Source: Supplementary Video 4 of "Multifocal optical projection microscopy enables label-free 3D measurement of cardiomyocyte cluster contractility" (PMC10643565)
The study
The authors add an electrically tunable lens to an optical projection tomography setup, so the focal plane can be changed without moving the sample. They film beating clusters of cardiomyocytes derived from human induced pluripotent stem cells, embedded in Geltrex hydrogel, and measure their motion by optical flow.

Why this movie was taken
It belongs to the drug experiment. One cluster in a glass cuvette at 37 °C was filmed before (baseline) and after adrenaline (1 µM final, pipetted on top of the gel, with a 20–30 min wait before filming). Brightfield, no label, 10x/0.28 NA objective. Two panels side by side, synchronized to the first contraction; they are not labelled, and left = before, right = after is presumed from the caption order. The printed clock runs from 0:00 to 5:95 s, read as 0 to 5.95 s; 120 frames, so about 0.05 s apart. Which cluster and focal plane are shown is not stated. No scale bar.

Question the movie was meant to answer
Does the beating of the cluster differ before and after adrenaline, in rate, timing or size of the movement?

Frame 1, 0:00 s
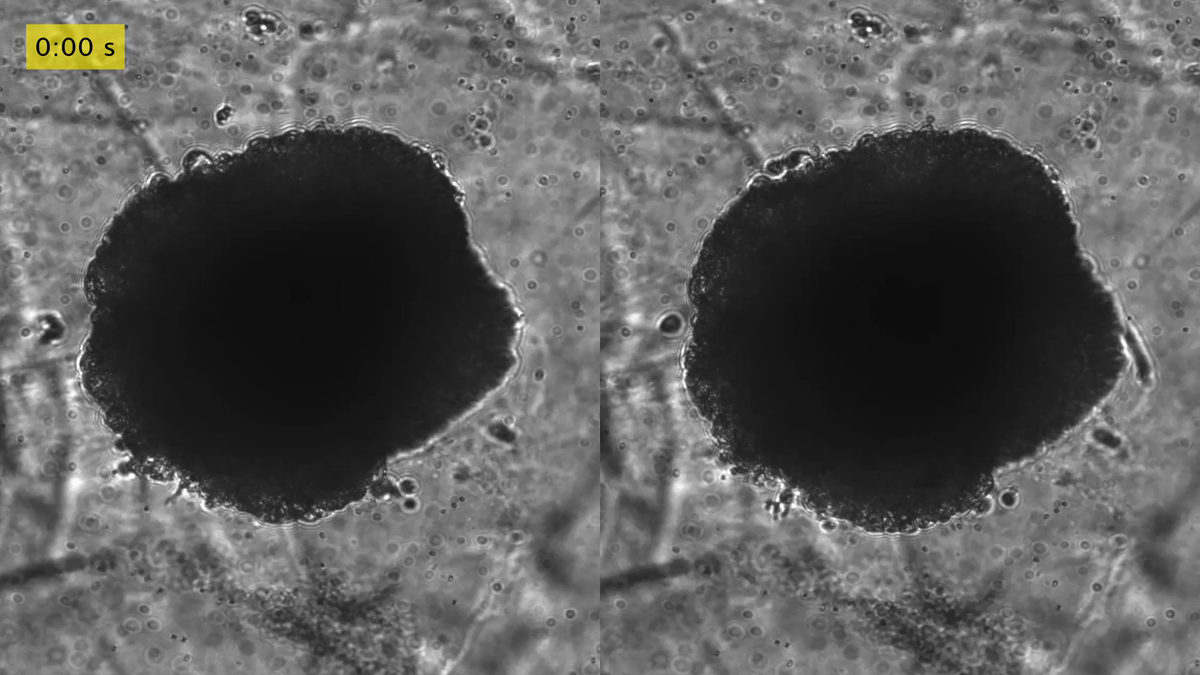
The system is a ball of human stem-cell-derived cardiomyocytes, held in Geltrex and beating without nerves. In such clusters, some cells typically depolarise spontaneously and gap junctions pass the action potential on. Calcium entry triggers further release from the sarcoplasmic reticulum, myosin pulls on actin, and the cells relax as calcium is pumped back or extruded. Adrenaline should act through beta-adrenergic receptors, cAMP and protein kinase A to speed pacemaking, increase calcium flux and hasten relaxation. How far it does so here depends on how mature the cells are and how much drug crosses the gel.

The tissue is so thick and dense that its core blocks the light, so contraction can be read only from the rim, where rounded cells or blebs are resolved, and from the gel it pulls on. The same lobed outline, with its blunt tip and the notch beneath, appears before and (presumably) after the drug, so the cluster has stayed intact. Some loose cells or debris around it have shifted, and the lower margin sits slightly further out afterwards; settling or a small focus change could explain that as well as altered tone. A single frame cannot show whether the cells are at rest or starting to shorten, and because the panels are aligned to the first beat, rate differences can emerge only from later beats.

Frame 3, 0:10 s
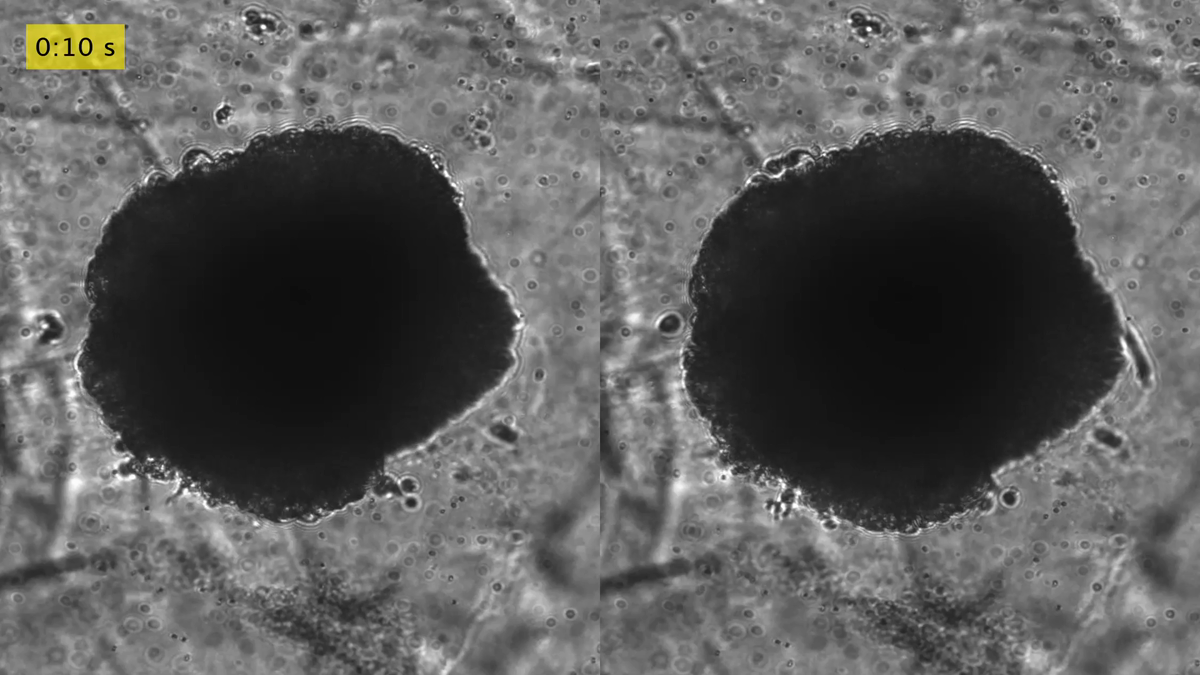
The cluster has begun its first contraction, both before and after adrenaline. It hardly moves up to 0.05 s. By 0.10 s the flank between the notch and the blunt tip has been drawn inward, while the opposite flank has started to bulge outward and the cells at the notch have shifted toward the tip. The untreated cluster is already more than halfway through its outward bulge at that flank, and the treated one a little under halfway, a difference of less than one sampling interval.

The fine grain of the rim cells is smeared at 0.10 s. That fits cells moving quickly within the exposure, as calcium released after the action potential lets myosin engage actin, although video compression can also erase grain in such dark tissue. The sudden departure from a still outline suggests that the cells were at rest at the start and are now actively shortening. A similar start in both recordings is expected from the alignment and says nothing yet about the drug.

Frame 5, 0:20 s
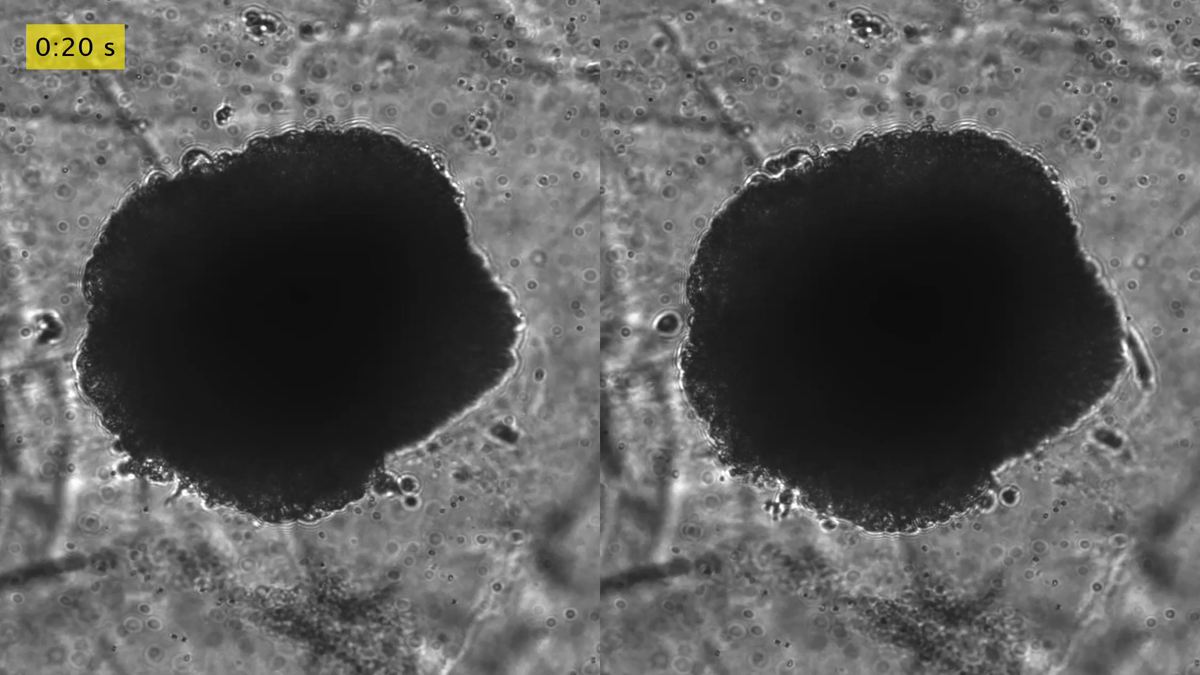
The cluster reaches peak shortening at about 0.15–0.20 s, before and (presumably) after adrenaline. The flank between notch and tip is pulled inward by about 0.8% of the cluster's width. The tip slides toward the notch and the cells at the notch move toward the tip, which shortens the distance between them by about 2%. The opposite flank bulges outward by nearly as much as the first is pulled in and pushes the loose cell beside it. Distant debris hardly moves, and the material under the cluster is tugged toward it.

Because notch and tip approach each other, this is a real deformation rather than a shift of the whole sample. The strongest visible shortening is in the sector between notch and tip, perhaps because working cardiomyocytes or their attachments are concentrated there. Muscle keeps nearly constant volume, so this sector probably displaces softer or less contractile tissue, which then bulges on the far side. The pattern, size and timing of the movement are alike in both recordings, so this first beat gives no sign of stronger contraction with the drug.

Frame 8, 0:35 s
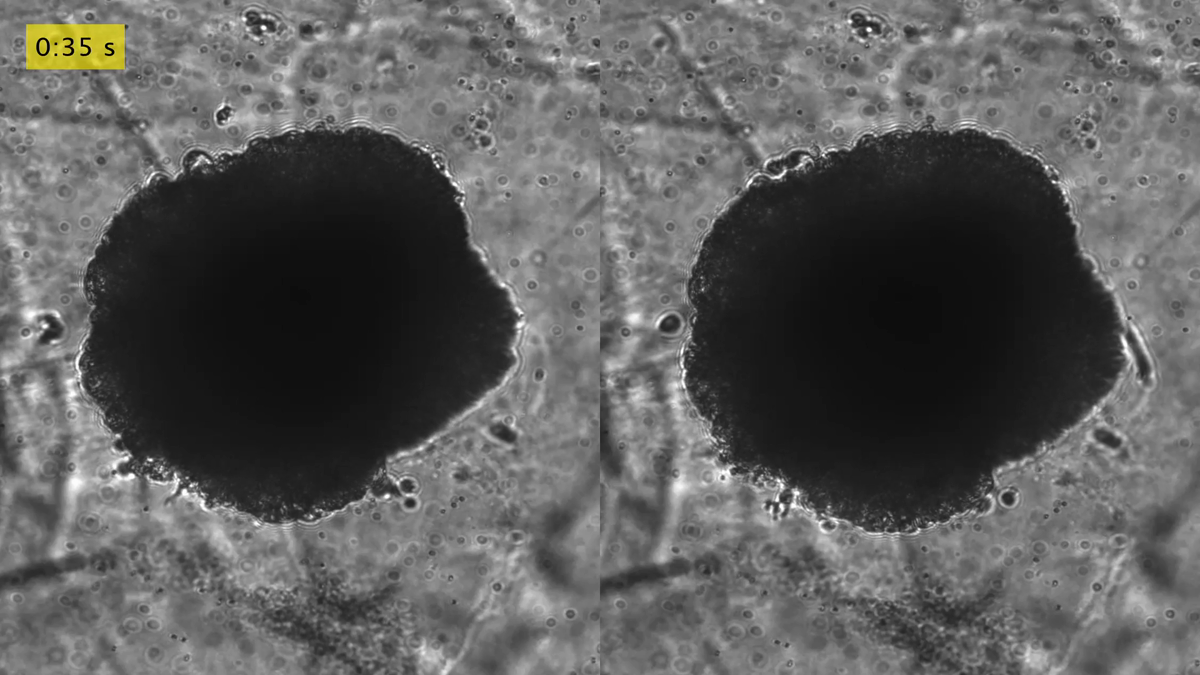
The cluster is now relaxing. From 0.20 to 0.35 s, before and (presumably) after adrenaline, the outward bulge opposite the tip falls to less than a fifth of its peak, and the loose cell beside it follows. Over the same time the flank between notch and tip moves back outward, and the notch and tip have separated again. Every part of the rim is heading toward the position it held before the beat, so this is recoil of the stretched tissue and gel as calcium is removed and cross-bridges detach, rather than a second active pull.

The flank between notch and tip recovers last: at 0.35 s it keeps about two fifths of its displacement before the drug and about three tenths after. The tissue that shortened most visibly therefore seems to release its tension more slowly than the passively bulged side returns. The treated cluster is slightly further along, which would fit faster relaxation, but one beat sampled every 0.05 s is too little to claim it.

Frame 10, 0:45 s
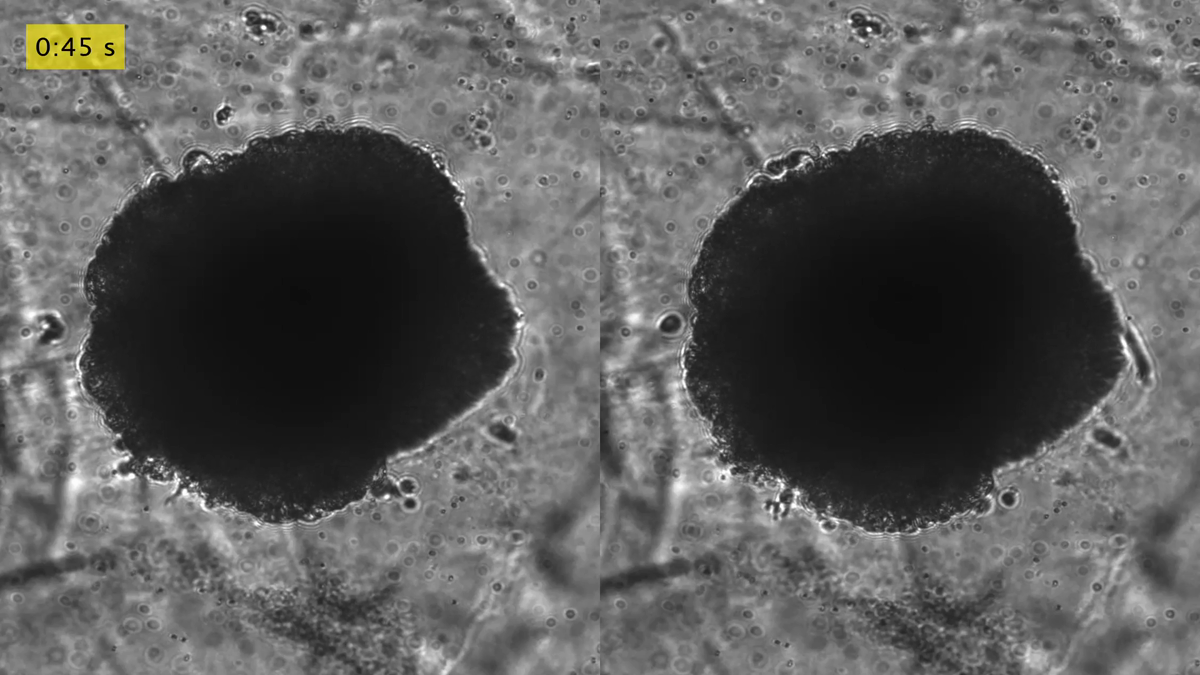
The cluster is back at rest, or nearly so, before and (presumably) after adrenaline. By 0.45 s the opposite flank, the tip and the loose cell have returned to the positions they held before the beat. The flank between notch and tip keeps about a seventh of its inward displacement in the untreated cluster and less in the treated one.

Because the rim matches its starting outline, held tension near peak shortening is unlikely. The cells have more probably cleared most of their calcium and detached their cross-bridges, and the stillness is the electrical interval in which pacemaker cells drift toward their next threshold. The whole movement, from first shortening to rest, took roughly 0.35 s. The treated cluster settled slightly sooner, a small difference that would fit faster calcium removal under beta-adrenergic drive but needs more beats to support it.

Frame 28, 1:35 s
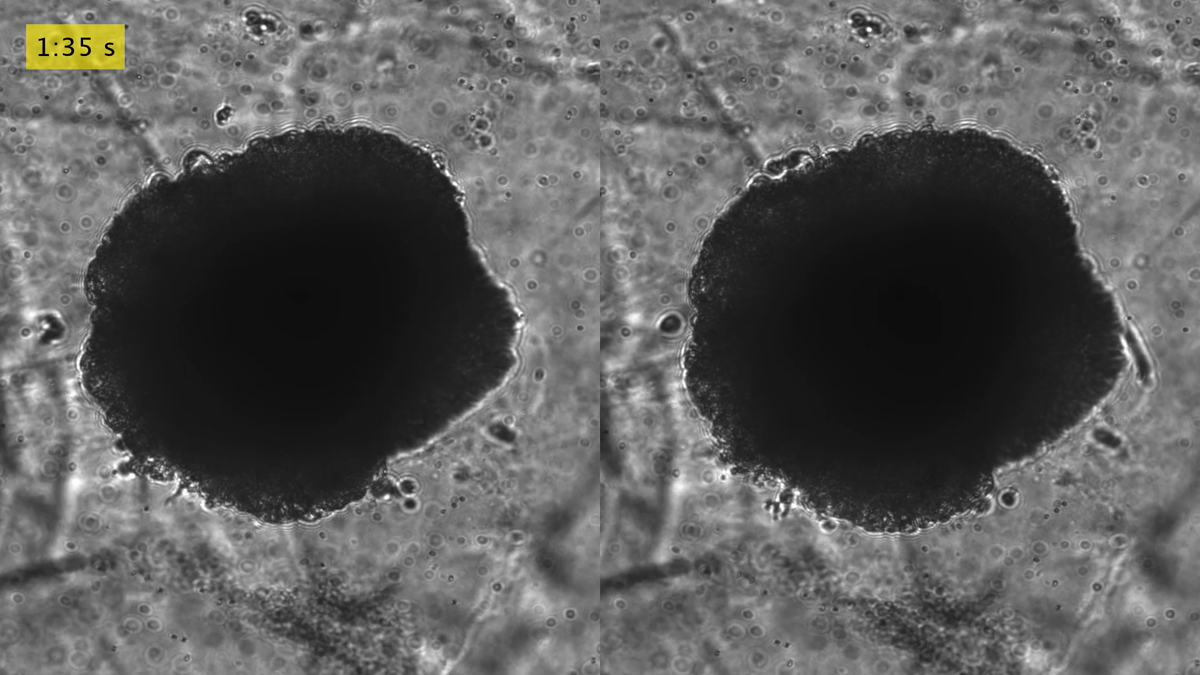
The cluster beats again in both recordings, but once before adrenaline and twice after it. The untreated cluster starts its second contraction at about 0.75 s, is most deformed at 0.80–0.90 s and is at rest again from about 1.10 s. After presumed adrenaline, contractions peak near 0.65 s and again near 1.10–1.15 s. Each beat repeats the first: the flank between notch and tip is pulled inward and the opposite flank bulges outward. Both clusters are at rest at 1.35 s.

The untreated interval is about 0.65 s, or 90 beats per minute. The treated intervals are 0.45–0.50 s, or somewhat under 130 per minute. The rate difference therefore shows from the second beat. Faster beta-adrenergic pacemaking could explain it, since cAMP steepens the drift toward threshold in stem-cell-derived pacemaker cells (PMC8245366). Warming or spontaneous drift in rhythm could also contribute. The displacement is similar in both, so the treated cluster beats more often without visibly larger strokes.

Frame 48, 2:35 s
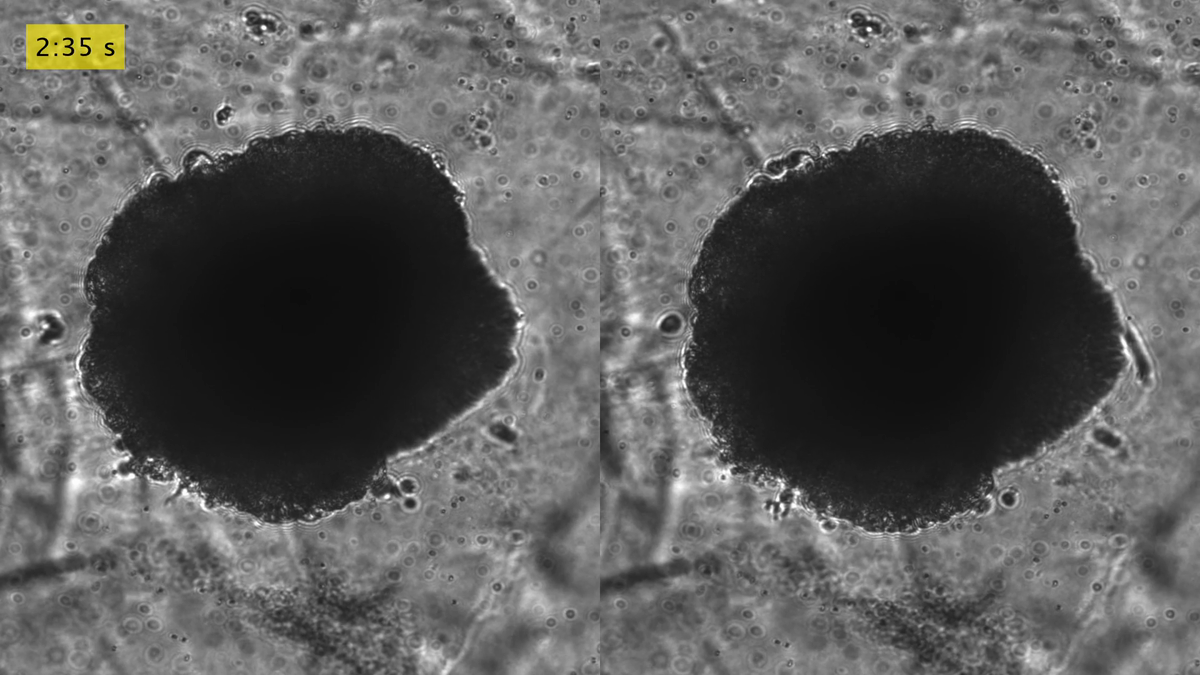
The cluster beats twice in both recordings, out of step. The untreated cluster contracts from about 1.40 s, peaking near 1.45–1.55 s, and again from about 2.05 s, peaking near 2.10–2.20 s. After presumed adrenaline, peaks come at about 1.55–1.60 and 2.00–2.05 s. Each contraction draws in the flank between notch and tip and pushes out the opposite side, and loose cells next to the cluster ride along while distant debris hardly moves.

The spacing stays at about 0.65 s before the drug and 0.45–0.50 s after it. Such regular rhythms suggest one dominant pacemaker region in each state, probably spreading through gap junctions. At 2.35 s the untreated cluster is still finishing its recoil, with about a quarter of the inward displacement left at the flank between notch and tip, while the treated cluster is already still. A shorter interval fits PKA- and cAMP-enhanced pacemaker current and calcium cycling. Both return to the same resting outline after each beat, so neither shows an obvious change in tone.

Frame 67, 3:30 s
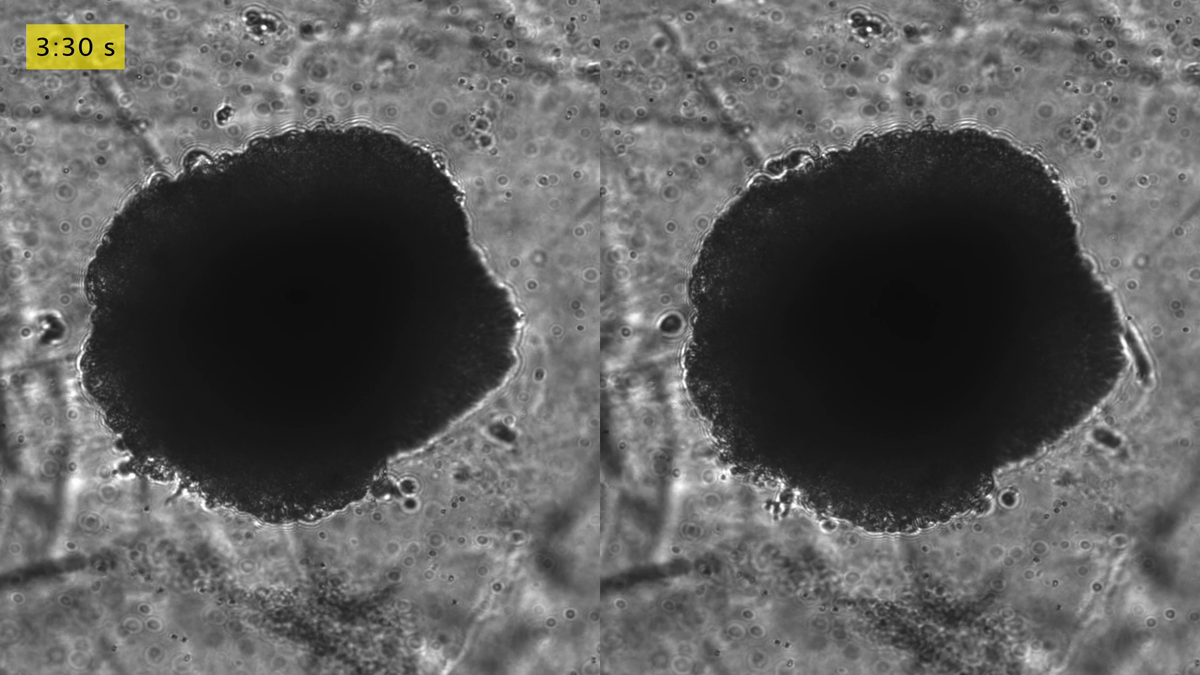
After presumed adrenaline, the cluster contracts twice, peaking near 2.50–2.55 and 2.95–3.00 s, while the untreated cluster contracts once, starting at about 2.75 s and peaking near 2.80–2.85 s. Both are at rest at 3.30 s. The treated cluster still beats every 0.45–0.50 s and the untreated one about every 0.65 s, so the two steady rhythms keep sliding past each other.

In both, the stroke takes about 0.1–0.15 s and the return about 0.2 s. That asymmetry fits rapid calcium-triggered cross-bridge cycling, followed by slower calcium reuptake and elastic recoil. The treated cluster has less still time before each new stroke, yet it reaches its resting outline between beats, so relaxation keeps up with the higher rate. The pull at the flank between notch and tip remains near 0.8% of the cluster's width in both, and successive beats neither strengthen nor fade. With several beats now seen in each, the higher treated rate is a stable feature rather than a single early beat.

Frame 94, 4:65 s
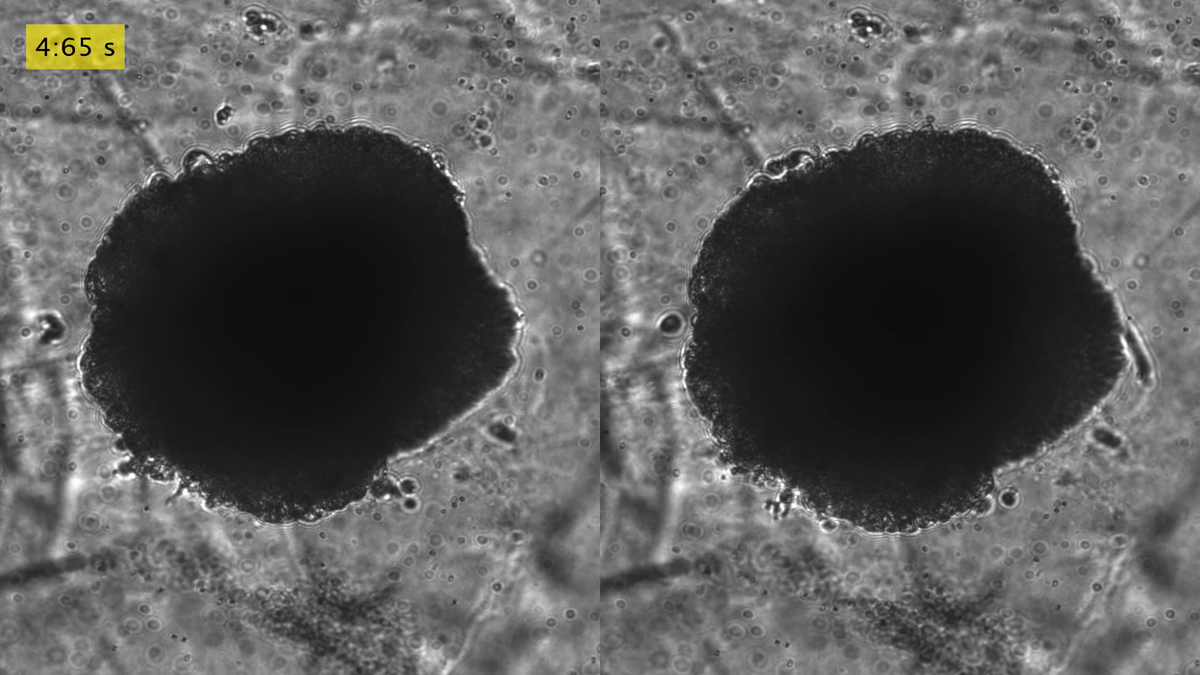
After presumed adrenaline, the cluster contracts three times, peaking near 3.45, 3.90–3.95 and 4.40 s, while the untreated cluster contracts twice, near 3.45–3.50 and 4.10–4.15 s. The two rhythms come almost into step near 3.45 s, when the untreated cluster makes its sixth beat and the treated one its eighth. Five untreated intervals therefore last about as long as seven treated ones, which puts the treated rate about 40% higher. The rates are about 91 and 128 beats per minute. By 4.65 s both are at rest.

Neither rhythm skips or visibly drifts. A steady shift of this kind fits beta-adrenergic signalling that speeds the spontaneous depolarisation of a dominant pacemaker region, through pacemaker current and calcium cycling, with neighbouring cells still following every beat. Displacement of the flank between notch and tip is the same as before, and the resting outline is unchanged. The effect is therefore mainly in rate; this view of the rim shows no growth in stroke size.

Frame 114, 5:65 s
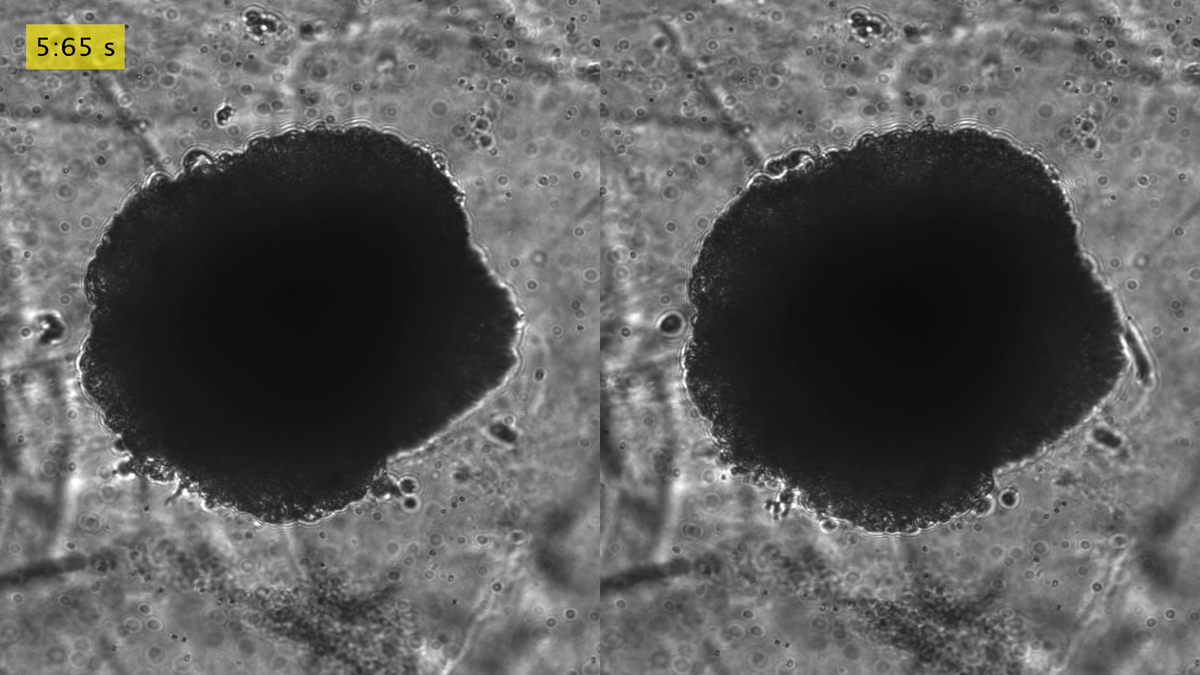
The cluster beats twice in each recording. The untreated cluster contracts at about 4.75–4.85 and 5.40–5.50 s. The treated one does so at about 4.85–4.90 and 5.30–5.35 s, with the two beats closer together. At 5.65 s the treated cluster is already at rest, although its last beat came only slightly earlier, while the untreated flank between notch and tip still keeps about a quarter of its inward displacement.

Beat after beat, the treated cluster stays displaced for a slightly shorter time: about 0.20 s at half height at the flank between notch and tip, against about 0.22 s before the drug, with a similar difference on the opposite flank. The change is small for frames 0.05 s apart, but it recurs. It would fit PKA speeding calcium removal and shortening the contraction, as isoproterenol shortens relaxation in engineered human heart tissue (PMC10352809). A higher rate could also shorten each beat on its own. Inward displacement has not grown, so there is still no sign of stronger contraction, although a dark core seen in one plane could hide it.

